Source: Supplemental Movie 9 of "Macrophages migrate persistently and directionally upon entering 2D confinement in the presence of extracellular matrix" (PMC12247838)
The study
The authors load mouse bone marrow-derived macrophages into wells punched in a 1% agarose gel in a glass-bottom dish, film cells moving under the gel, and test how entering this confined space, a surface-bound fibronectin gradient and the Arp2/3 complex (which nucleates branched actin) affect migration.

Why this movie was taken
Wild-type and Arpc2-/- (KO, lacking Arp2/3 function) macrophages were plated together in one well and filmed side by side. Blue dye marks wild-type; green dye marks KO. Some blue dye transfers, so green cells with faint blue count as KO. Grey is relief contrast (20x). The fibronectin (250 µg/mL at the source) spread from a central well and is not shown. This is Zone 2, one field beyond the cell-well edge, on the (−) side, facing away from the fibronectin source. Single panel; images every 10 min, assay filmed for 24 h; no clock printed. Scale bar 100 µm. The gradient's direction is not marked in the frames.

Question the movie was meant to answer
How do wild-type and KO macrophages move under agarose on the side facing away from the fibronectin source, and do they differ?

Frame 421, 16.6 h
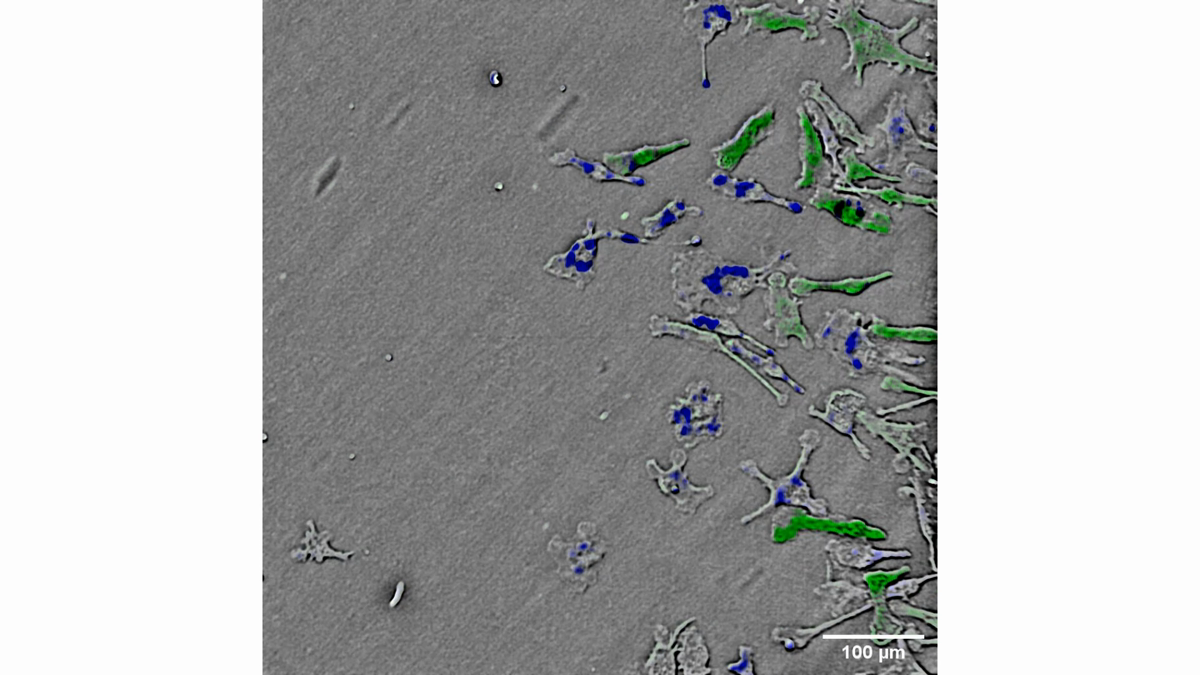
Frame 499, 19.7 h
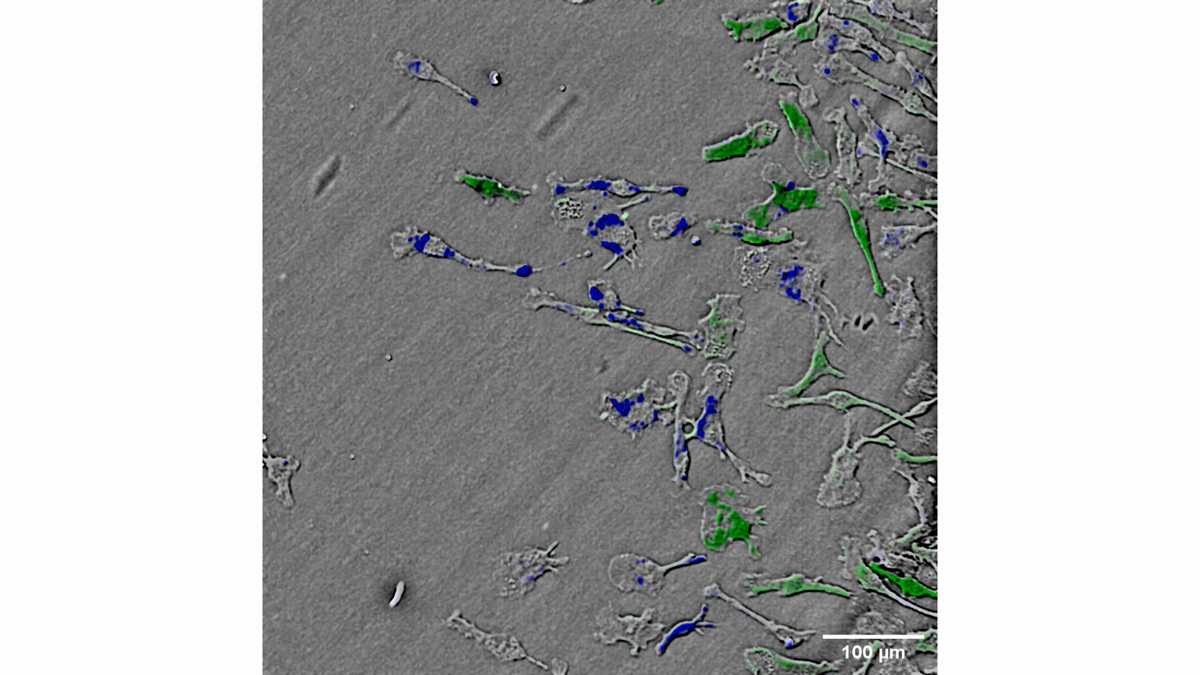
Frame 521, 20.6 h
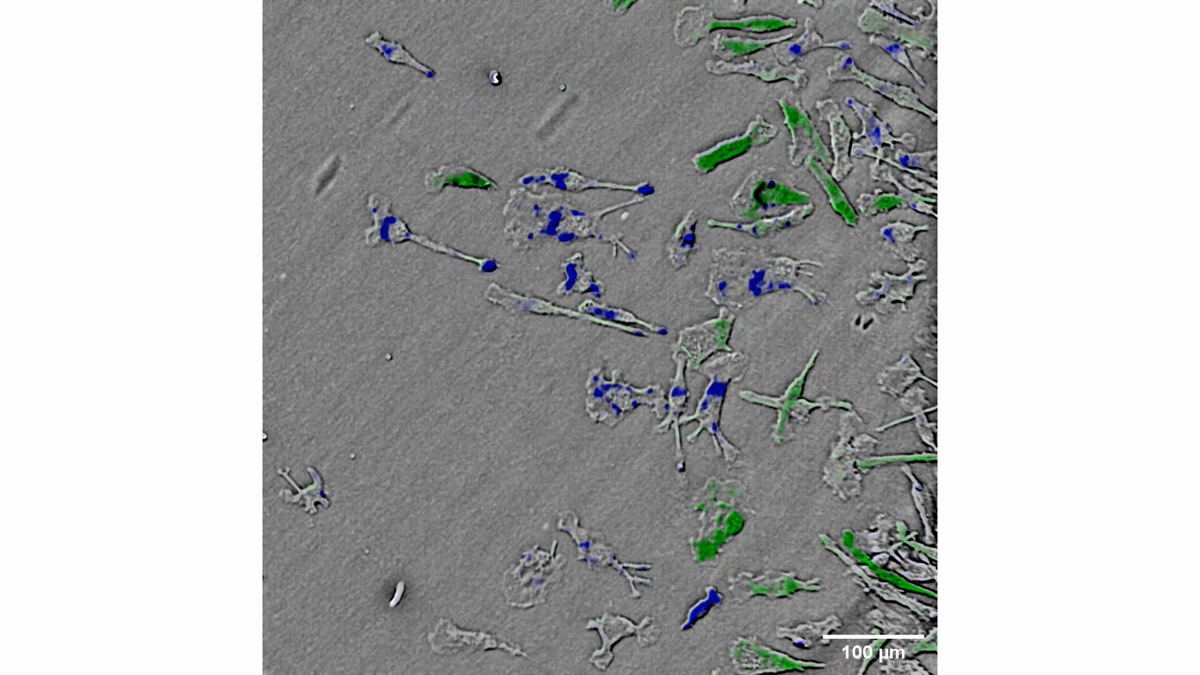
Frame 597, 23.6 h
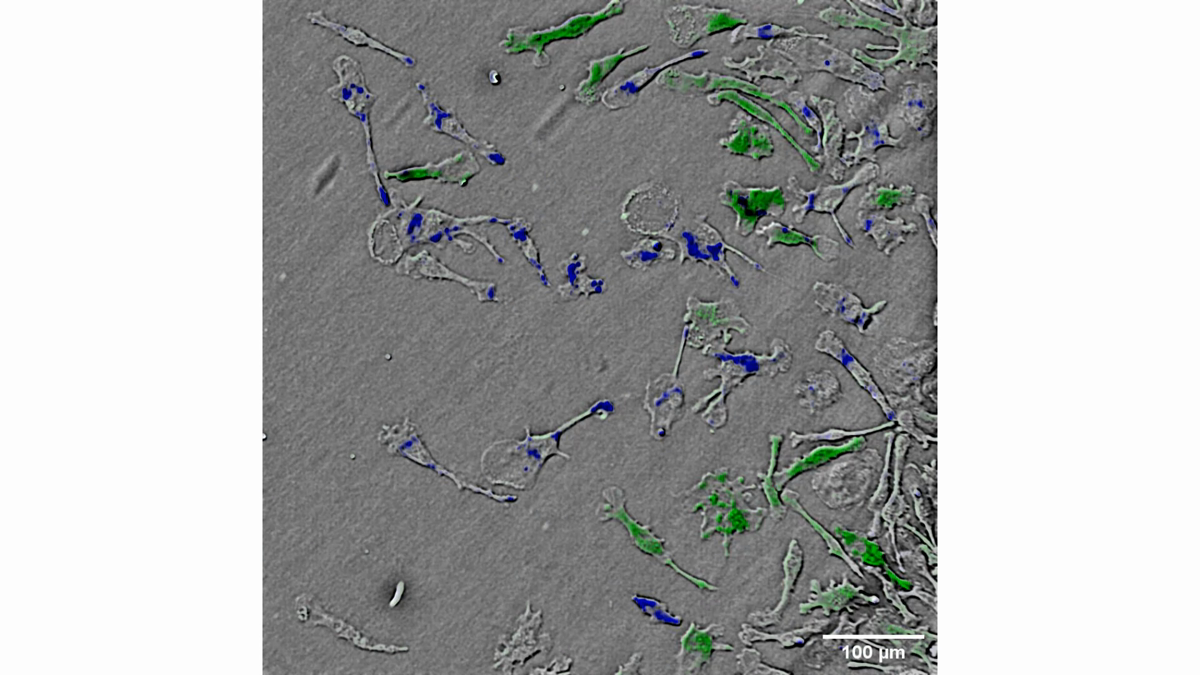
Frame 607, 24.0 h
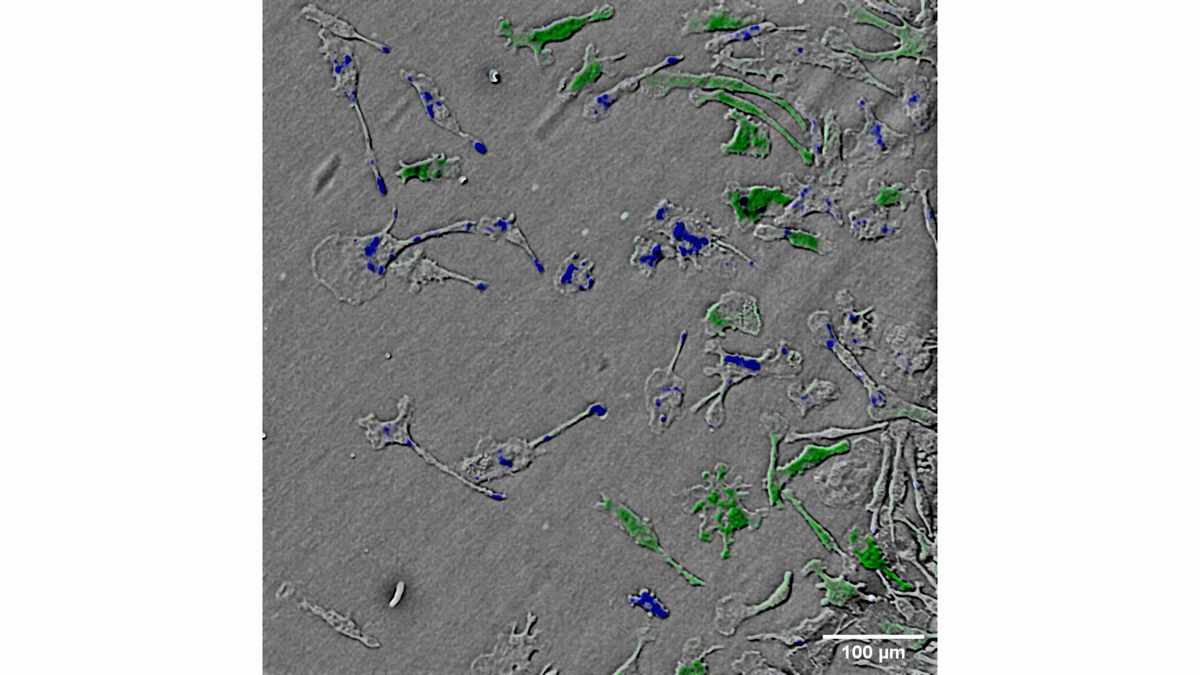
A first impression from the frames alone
The most persistent KO cell travels just behind a wild-type cell's tail, then slows after they separate. Seen: this KO cell touches wild-type cells at about 14.4-15.0 h. At 16.6-18.5 h its front lies at or very near the tail tip of the wild-type cell ahead. By 19.2-19.7 h that cell has veered away, and the KO cell's outward gain falls to about 40 µm in three hours (20.6-23.6 h). Inference: the wild-type cell may open gel, lay down matrix or retraction fibres, or give a local cue that the KO cell follows. If so, persistence without Arp2/3 in this mixed assay would be partly borrowed, and the KO defect would be underestimated. Against it: a lower KO cell later advances with no obvious wild-type cell directly ahead, and this is one pair.

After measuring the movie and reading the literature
Mutant cell speeds up after leaving its "leader"
In the one pair seen, a macrophage lacking Arp2/3 barely advanced while touching a normal cell's tail, then turned off that cell's path and ran about three to four times faster for two hours over mostly uncrossed ground, so this pair does not support the idea that its persistence was borrowed.

The proposal was that an Arp2/3-null (KO) macrophage owed its long outward run to a wild-type cell ahead, and faltered when that cell veered away. The decisive controls (KO-only wells, gel or matrix imaging) do not exist in these data, so mechanism is untested. What can be tested is order and place, in one pair.

The encounter is real. The KO cell touches wild-type cells at 14.5-15 h and its front reaches a narrow wild-type cell's tail tip at 16.9-17.4 h, within 2-15 px. In this spell it barely advances, at 15-21 µm/h. The two part at about 17.5 h: the wild-type cell goes up and left, the KO cell passes below its tail. By 18.5 h they are about 54 px apart. A broken-line fit puts the speed-up at 17.4 h and the slow-down at 20.1 h, 2.6 h after separation.

Place agrees, with a caveat. Overlap with that cell's sweep is 44-81% at 16.6-17.8 h and zero from 18.4 h. From 18.15 to 20.05 h only 11% of newly covered ground had been crossed by any other cell, while the KO cell made 57.8±5.1 µm/h. Against my reading, the first half hour of the fast phase lies on crossed ground, the cell was also fast on crossed ground before 16 h, and the mask can under-count. So a brief benefit cannot be excluded; dependence of the whole run on the wild-type path can be set aside for this cell.

Pooled KO fragments show no detectable advantage on crossed ground in either mixed movie, but both intervals include zero and crossed ground is crowded. In Movie 8 the one leading KO cell has an undyed cell behind it and reverses after touching a wild-type tail.

The slowing at 20 h coincides with a previously fixed particle moving with the cell, from about 19.9 to 21.8 h. But the cell stays slow after leaving it, and wild-type cells close in later. This is one event; the cause is open. Bead uptake in confined BV2 cells is reported to raise persistence, Arp2/3-dependently.

The source paper shows this field in Figure 3E, reports pooled measures, and raises path alteration only in general; supplements S3-S6 contain no path analysis. Pioneer and footprint effects are published. The claim of borrowed persistence gets no support here. Low interest.

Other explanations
1. WT opens gel or lays a track the KO follows (about 7%). For: 44-81% overlap at 16.6-17.8 h; fast phase starts there. Against: slowest spell is also there; fast run continues off-path.
2. WT tail restrains the KO and its departure frees it (about 15%). For: speed-up at 17.4 h, front stops at tail tip. Against: one event; spontaneous run/pause switching gives the same trace.
3. WT contact leaves a lasting polarity boost (about 3%). For: run follows contact. Against: nothing tests it.
4. Separate question, late slowing: particle handling contributes (about 40%). For: particle moves from about 19.9 h, slowing at 20.1 h. Against: cell stays slow after the particle is dropped; a WT cell that took in a particle at about 20.0 h was already nearly stationary, so it adds no support. Crowding by WT cells is clear only from about 21.8 h, after the slow-down.
5. Display or tracking artefact (under 5%): hand-read front and automatic body agree from 16 h on; a static spot drifts about 2 px.

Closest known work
Nearest: PMC12140350 (passages opened): pioneer neutrophils deform a liquid interface and trailing cells go faster. The proposal is the same idea; this pair shows the opposite timing, so nothing new is left to claim.
PMC8257581 (passages opened): cells leave long-lived footprints that later cells adhere to and move better on; micropatterns, other cells.
PMC10198726 (passages opened): leader neural crest remodels fibronectin for trailing cells; observations plus model.
PMC12486203 (same laboratory; passages opened): bead uptake makes confined BV2 cells more persistent, Arp2/3-dependently. Here one Arp2/3-null cell slowed while handling an unidentified particle.
PMC12264731 (Biology Open version of source; passages opened): same Zone 2 and first-responder statements.
PMC12307229 (abstract only, not opened): leukocytes dilate a path with central actin.

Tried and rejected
Strict automatic linking lost the KO cell at 40-px jumps; guided matching missed two images. First any-cell mask counted the KO's own clear front and the particle; I assumed this at first, then tested it with a corrected mask, which lowered but did not abolish crossed ground during the run. Speed at 15.1-16.0 h from the merged mask (101 µm/h) is unreliable. The pooled test is confounded by crowding and uses track fragments, not whole cells. Brightness-only particle tracking failed inside the cell; a spot filter with visual check was used. One search for phagocytosis slowing migration found nothing matching.

